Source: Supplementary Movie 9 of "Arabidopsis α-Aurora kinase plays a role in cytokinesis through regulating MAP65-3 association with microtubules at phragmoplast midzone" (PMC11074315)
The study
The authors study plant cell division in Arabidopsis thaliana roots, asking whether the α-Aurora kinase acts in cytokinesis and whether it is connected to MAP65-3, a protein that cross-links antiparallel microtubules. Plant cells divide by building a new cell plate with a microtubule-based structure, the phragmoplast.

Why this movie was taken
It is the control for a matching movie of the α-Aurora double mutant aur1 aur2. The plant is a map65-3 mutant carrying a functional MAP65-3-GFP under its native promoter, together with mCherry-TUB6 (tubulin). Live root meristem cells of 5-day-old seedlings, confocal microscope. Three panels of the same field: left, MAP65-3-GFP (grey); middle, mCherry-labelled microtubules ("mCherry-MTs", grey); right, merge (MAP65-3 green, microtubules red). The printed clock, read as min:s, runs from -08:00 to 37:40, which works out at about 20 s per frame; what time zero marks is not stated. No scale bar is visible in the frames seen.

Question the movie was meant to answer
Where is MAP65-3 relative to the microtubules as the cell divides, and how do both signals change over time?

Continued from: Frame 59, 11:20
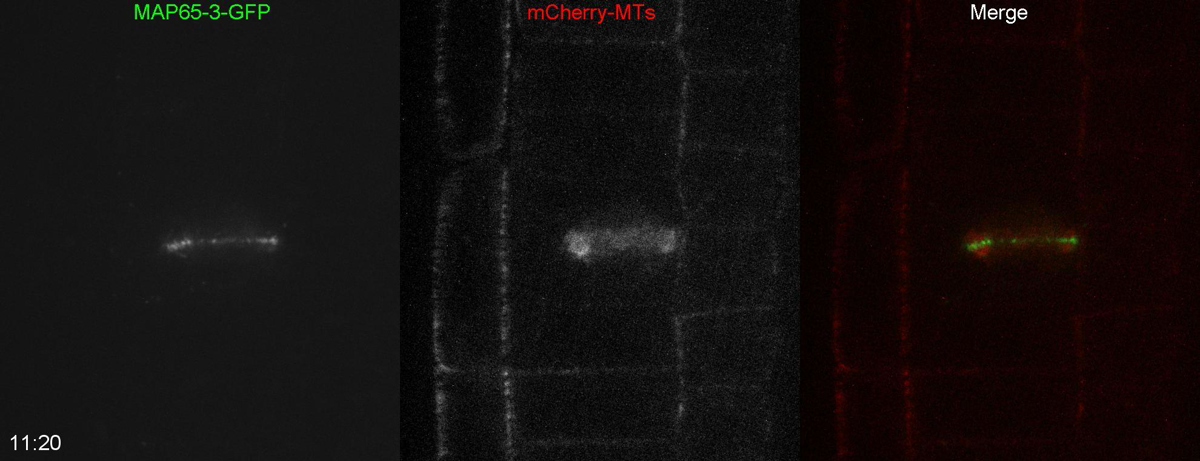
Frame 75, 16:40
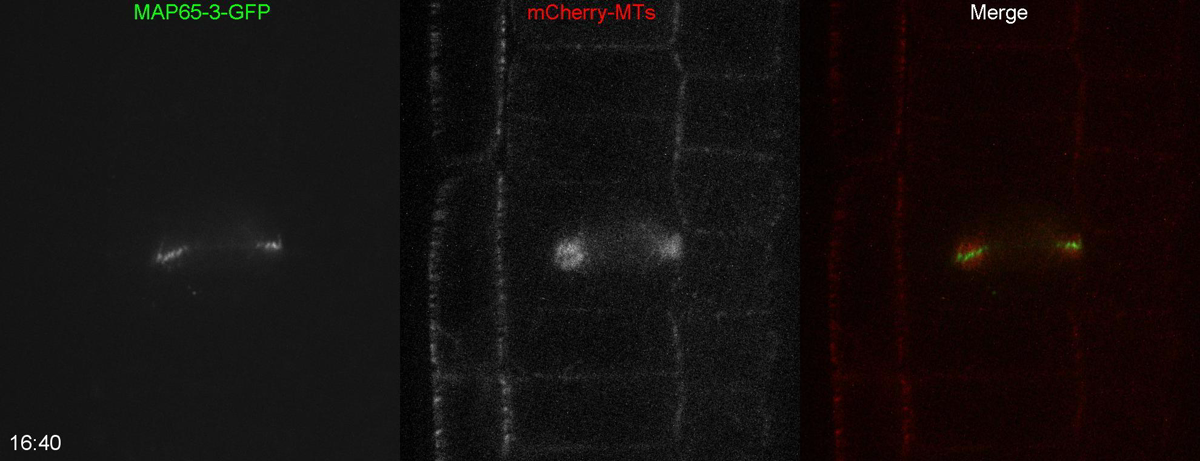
The phragmoplast has become a ring, cut here as two separate microtubule clusters with a largely cleared centre. Central tubulin and the central MAP65-3 line fade almost in parallel, by 16:40 to about 40% and just under 30% of their 11:20 levels; relative to the rims MAP65-3 falls slightly further. Both rims stay bright, ruling out bleaching alone, so central overlaps are probably being dismantled where the cell plate has matured, with MAP65-3 leaving with, or a little before, its microtubules. A very faint MAP65-3 line remains across the centre. A faint arch linking the rims in both channels is probably part of the ring out of focus.

Expansion is now slow and one-sided. The nearer rim's MAP65-3 reaches the side wall by about 12:20 and its tubulin then builds up there, strengthening the case for contact. The opposite rim gains only about 7% of the array's width and still has a wide gap to cross. That free rim also swings about 3°, mostly by 13:40, while the wall-side end holds its height, supporting the hinge idea. Its MAP65-3 forms slanted, staggered short streaks, probably overlaps of separate bundles not yet aligned in one plane.

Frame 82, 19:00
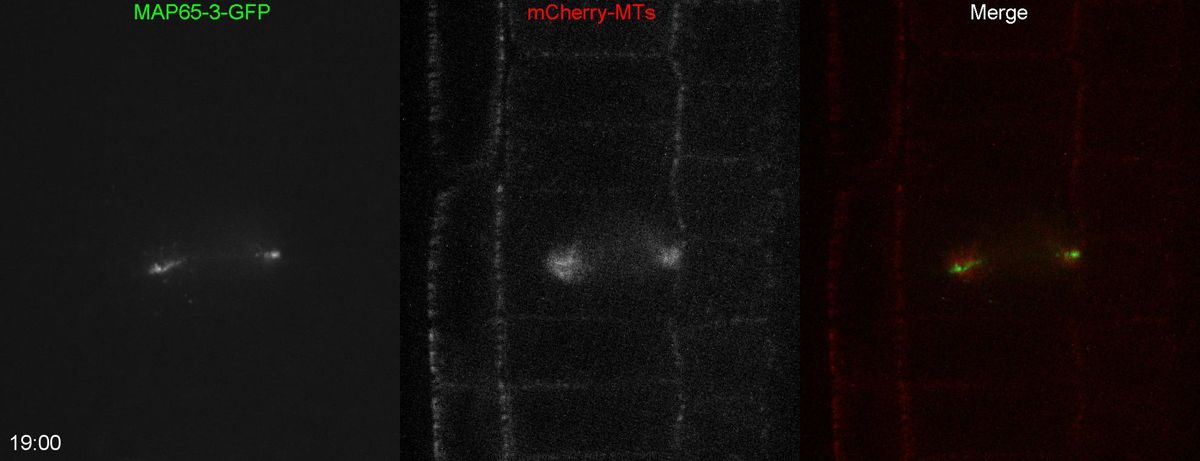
The phragmoplast ring keeps advancing toward the side wall it has not yet reached, and MAP65-3 is shifting toward the ring's outer edge. Relative to that wall, the free rim moves in small steps, gaining about 5% of the array's width and closing roughly a tenth of the gap. This is somewhat faster than over the previous five minutes.

MAP65-3 at the free rim changes from staggered streaks into a bright outer end with a weaker inward tail. Its tubulin cluster loosens from a round mass into splayed bundles, with little advance of its inner edge. New overlaps are therefore probably forming ahead of older ones that lose MAP65-3 before their microtubules fully disappear, though slanted bundles leaving focus could contribute.

At the wall-side rim, MAP65-3 contracts to a compact spot by the wall and tubulin becomes more compact, so inner overlaps are probably being removed there too. The faint arch between the rims fades, while the tilt barely changes, consistent with steadier anchorage.

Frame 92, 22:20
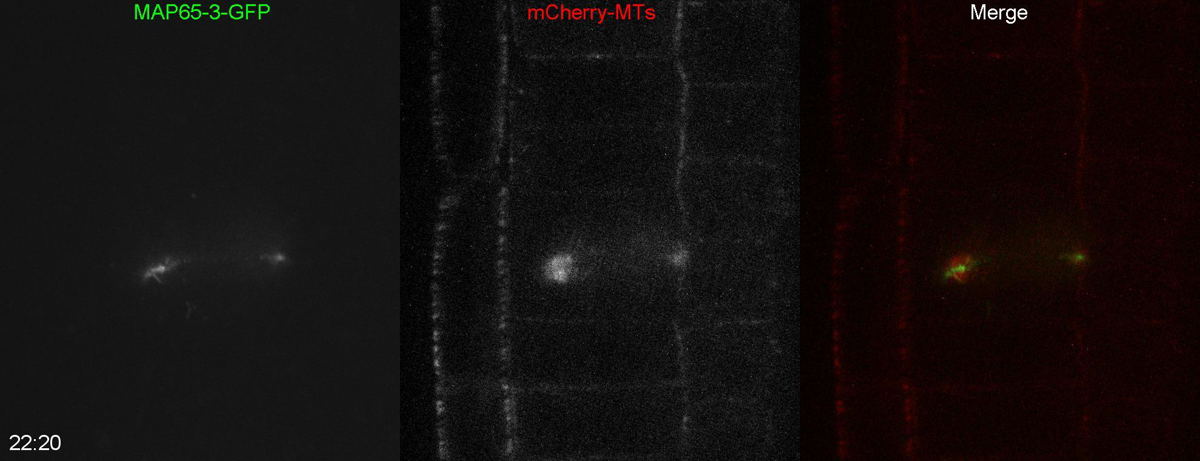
The phragmoplast ring is now thinning from behind faster than it advances. At the free rim, the inner edge of the tubulin cluster retreats steadily toward the unreached side wall, especially after 20:00. The outer edge closes only about a tenth of its remaining gap, so the cluster narrows by roughly a quarter and looks denser. Loss of trailing microtubules therefore probably outpaces addition at the front.

MAP65-3 still crosses the middle of this cluster as a slanted streak. By 22:20 its brightest part is no longer at the outer tip, which has become short and forked, so the outward concentration described at 19:00 was transient. The fork probably marks newly cross-linked bundles not yet aligned.

At the rim touching the other wall, tubulin shrinks and dims from about 21:20 while the free rim stays bright, so bleaching alone is unlikely. This fits local disassembly after wall contact, though defocus could contribute. MAP65-3 also weakens there but persists as a small spot, probably on the last overlaps. The tilt is essentially unchanged.

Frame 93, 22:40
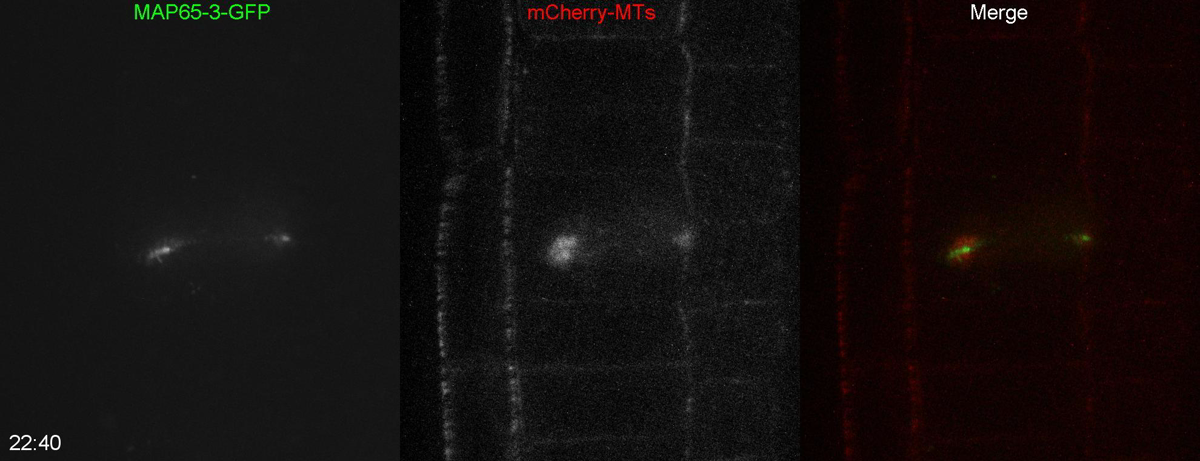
The phragmoplast ring makes no measurable advance in these 20 s. Relative to the unreached side wall, the outer edge of the free rim's microtubule cluster holds its position, while its inner edge retreats by at most a few percent of the remaining gap, too little to count as new clearing.

The clearest change is in the organisation of the free rim. MAP65-3 loses most of its forked tip and gathers into a brighter, straighter streak, which suggests that the stray cross-linked bundles seen at 22:20 were short-lived, either drawn into the midline, dismantled or out of focus. The tubulin now shows two lobes with a shallow notch on the inner side, and the MAP65-3 streak runs between them. This fits two opposing microtubule sets held together at their overlap, even this late in expansion.

At the wall-side rim, the faint tubulin patch and small MAP65-3 spot persist, so disassembly there is not yet complete. The tilt is unchanged.

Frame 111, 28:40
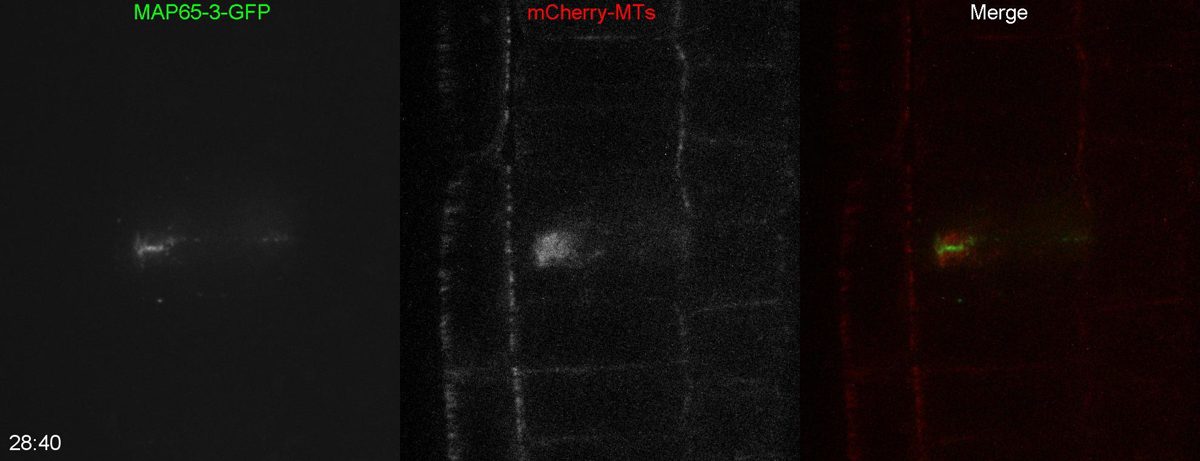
The phragmoplast's free rim is advancing again, with new microtubules probably now outpacing loss from behind. Its outer edge closes about two-fifths of the remaining gap to the unreached side wall, in fairly steady steps. The dense inner edge follows by much less and trails fine tubulin wisps from 26:40, so the cluster broadens by nearly half; the rear-led thinning at 22:20 was therefore temporary.

MAP65-3 stays at the middle of the cluster while its slanted streak flattens. At the outer tip it forms short branches from 25:40 and a crosswise, comb-like end by 27:20, probably overlaps of new bundles that are not yet aligned. A trailing wisp carries MAP65-3 too, so some of these stray bundles are cross-linked.

At the rim touching the other wall, the tubulin patch is nearly gone by 28:40. MAP65-3 there dims and breaks into small beads that extend inward along the plane, suggesting that disassembly is almost complete with a few cross-linked overlaps left. A very faint beaded MAP65-3 line also remains across the cleared centre throughout, with little tubulin beneath, and neither brightens nor disappears. It may mark residual overlaps along the plate; nothing shows overlaps re-forming there.

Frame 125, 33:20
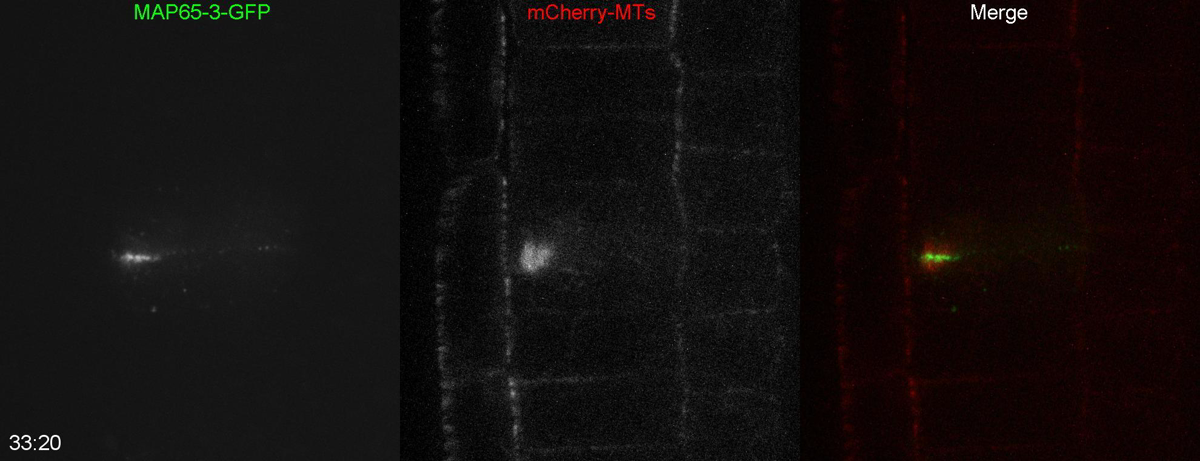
The phragmoplast's free rim is closing on its last side wall, with rear disassembly again outpacing addition at the front. After a pause until about 30:00, its outer edge closes a little over a third of the remaining gap, while the dense inner edge retreats by almost twice as much. The tubulin cluster therefore narrows by about a fifth and looks more compact. A slanted inner tail of bundles persists until about 32:00, then mostly fades, so these trailing microtubules are probably being dismantled.

MAP65-3 loses its comb-like outer end and gathers into a straight, bright, beaded streak. The overlaps are thus probably aligning in one plane as misaligned bundles disappear. The streak ends level with the dense tubulin, short of the wall, but by 33:20 faint MAP65-3 lies ahead of it at the wall, at the height where the streak points and with no clear tubulin beneath. It could mark the cortical division site, or sparse bundles too faint to see. Contact is not yet shown.

Behind the rim, faint MAP65-3 beads still cross the cleared centre to the already contacted wall, with little tubulin beneath. Their persistence makes a brief focus change a less complete explanation and favours residual MAP65-3 along the plate.

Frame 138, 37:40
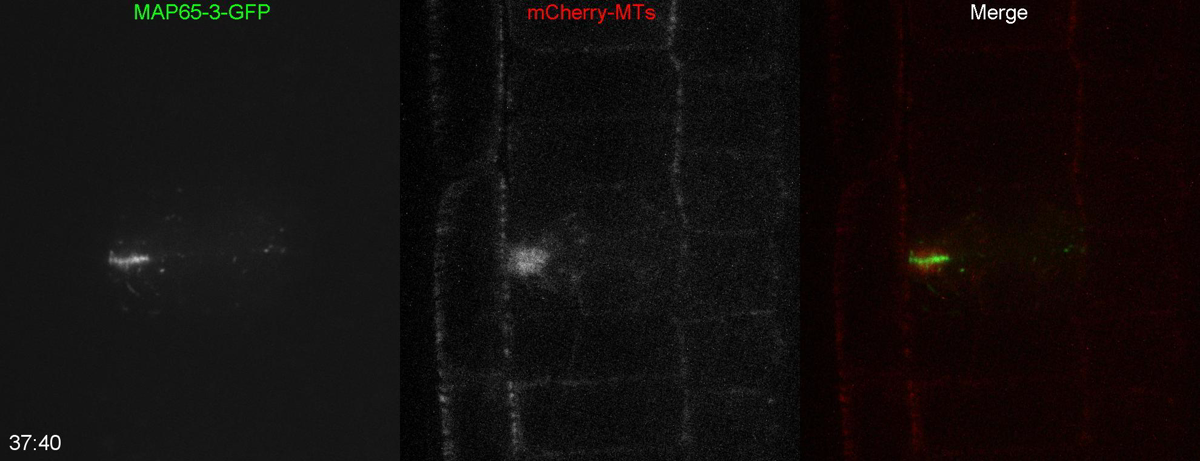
The phragmoplast's free rim has probably reached its last side wall, about 36 minutes after clock zero, but has not yet disassembled there. Its microtubule cluster advances steadily and closes about half the remaining gap by 36:40, while MAP65-3 moves ahead of it and by about 36:00-36:20 merges with the faint MAP65-3 already at the wall. Contact is likely, though membrane fusion cannot be seen. MAP65-3 stays a bright midline, becoming blunt at the wall by 37:40, while the tubulin cluster broadens and dims by roughly a tenth, perhaps an early loosening or loss of microtubules.

The daughter cells also seem to be rebuilding interphase microtubules. Fine tubulin strands fan inward from the rim from 34:00, and faint curved ones extend into the daughter cytoplasm by 37:40, probably around the unlabelled nuclei. Short, curved MAP65-3 streaks appear nearby, perhaps on bundled strands.

Across the cleared centre, the MAP65-3 line weakens further, leaving mainly separate beads, the brightest near the wall contacted first, along with new spots off the line. Residual plate-bound MAP65-3 is therefore probably being lost, although focus may contribute.

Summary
A dividing root cell builds a phragmoplast, whose opposing microtubule sets guide vesicles to an expanding cell plate. MAP65-3 cross-links these sets where they overlap. At -08:00 the cell holds a compact spindle carrying only faint MAP65-3. By -02:40, probably in anaphase, MAP65-3 loads as short segments on the midzone bundles, and by -00:20 these join into a thin line while polar microtubules disappear. The phragmoplast then widens as a solid, rocking disc, with misaligned, MAP65-3-bearing bundles at its rim (03:00 to 07:00). From 10:00 its centre clears, and by 16:40 it is a ring, seen as two clusters. One rim has probably met its side wall by about 12:20, and its microtubules are nearly gone by 28:40. The other advances by turnover, adding microtubules in front and losing them behind, and probably reaches its wall by about 36:20. At 37:40 that rim still holds microtubules and MAP65-3, so disassembly has not finished within the movie.

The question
The movie answers this clearly for one cell. MAP65-3 is scarce on the spindle (-08:00), then concentrates on the middle of the microtubule array, where antiparallel overlaps are expected (-02:40 to 00:00). As the phragmoplast expands, MAP65-3 remains a narrow midline spanning its width (01:40, 05:00). As the centre clears, central MAP65-3 falls with its microtubules or slightly ahead (12:20: about a third of rim level, against half for tubulin), leaving only a faint trace. It then stays with the last rim at the wall (37:40). How disassembly ends is not shown, and overlaps and the cell plate are inferred, not resolved. In the matching aur1 aur2 cell, central MAP65-3 is still about twice rim level at 12:20, when central tubulin has dropped to about a third. That suggests α-Aurora helps remove MAP65-3, but more cells are needed.

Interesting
First, the two rims meet their walls roughly 24 minutes apart, and the early rim disassembles first. The delay has a simple origin: at 00:00 the array already lay about 2.5 times farther from one wall. Wall contact may trigger local disassembly; one-sided cell-plate attachment, with MAP65-3 lost after attachment, is known in Arabidopsis roots (PMC10355833). Confidence is moderate, because defocus could contribute. Three-dimensional imaging with a membrane marker would test this.

Second, the disc pivots about its middle until about 09:40, but from about 10:00 its free end swings while the wall-side end holds its height. Cortical contact may anchor the phragmoplast; confidence is moderate. Laser-cutting that rim, or imaging mutants lacking division-site proteins such as POK kinesins, would test it.

Third, faint MAP65-3 spots sit at both side walls near the division plane before the rims arrive: the nearer from 01:40, the farther from about 05:20, then weakly at the height where the rim ends. They may mark the cortical division site, although MAP65-4 rather than MAP65-3 is reported to persist there (PMC6421500). Cortical microtubules are an alternative, and confidence is low to moderate. Imaging with a division-site marker would distinguish these.

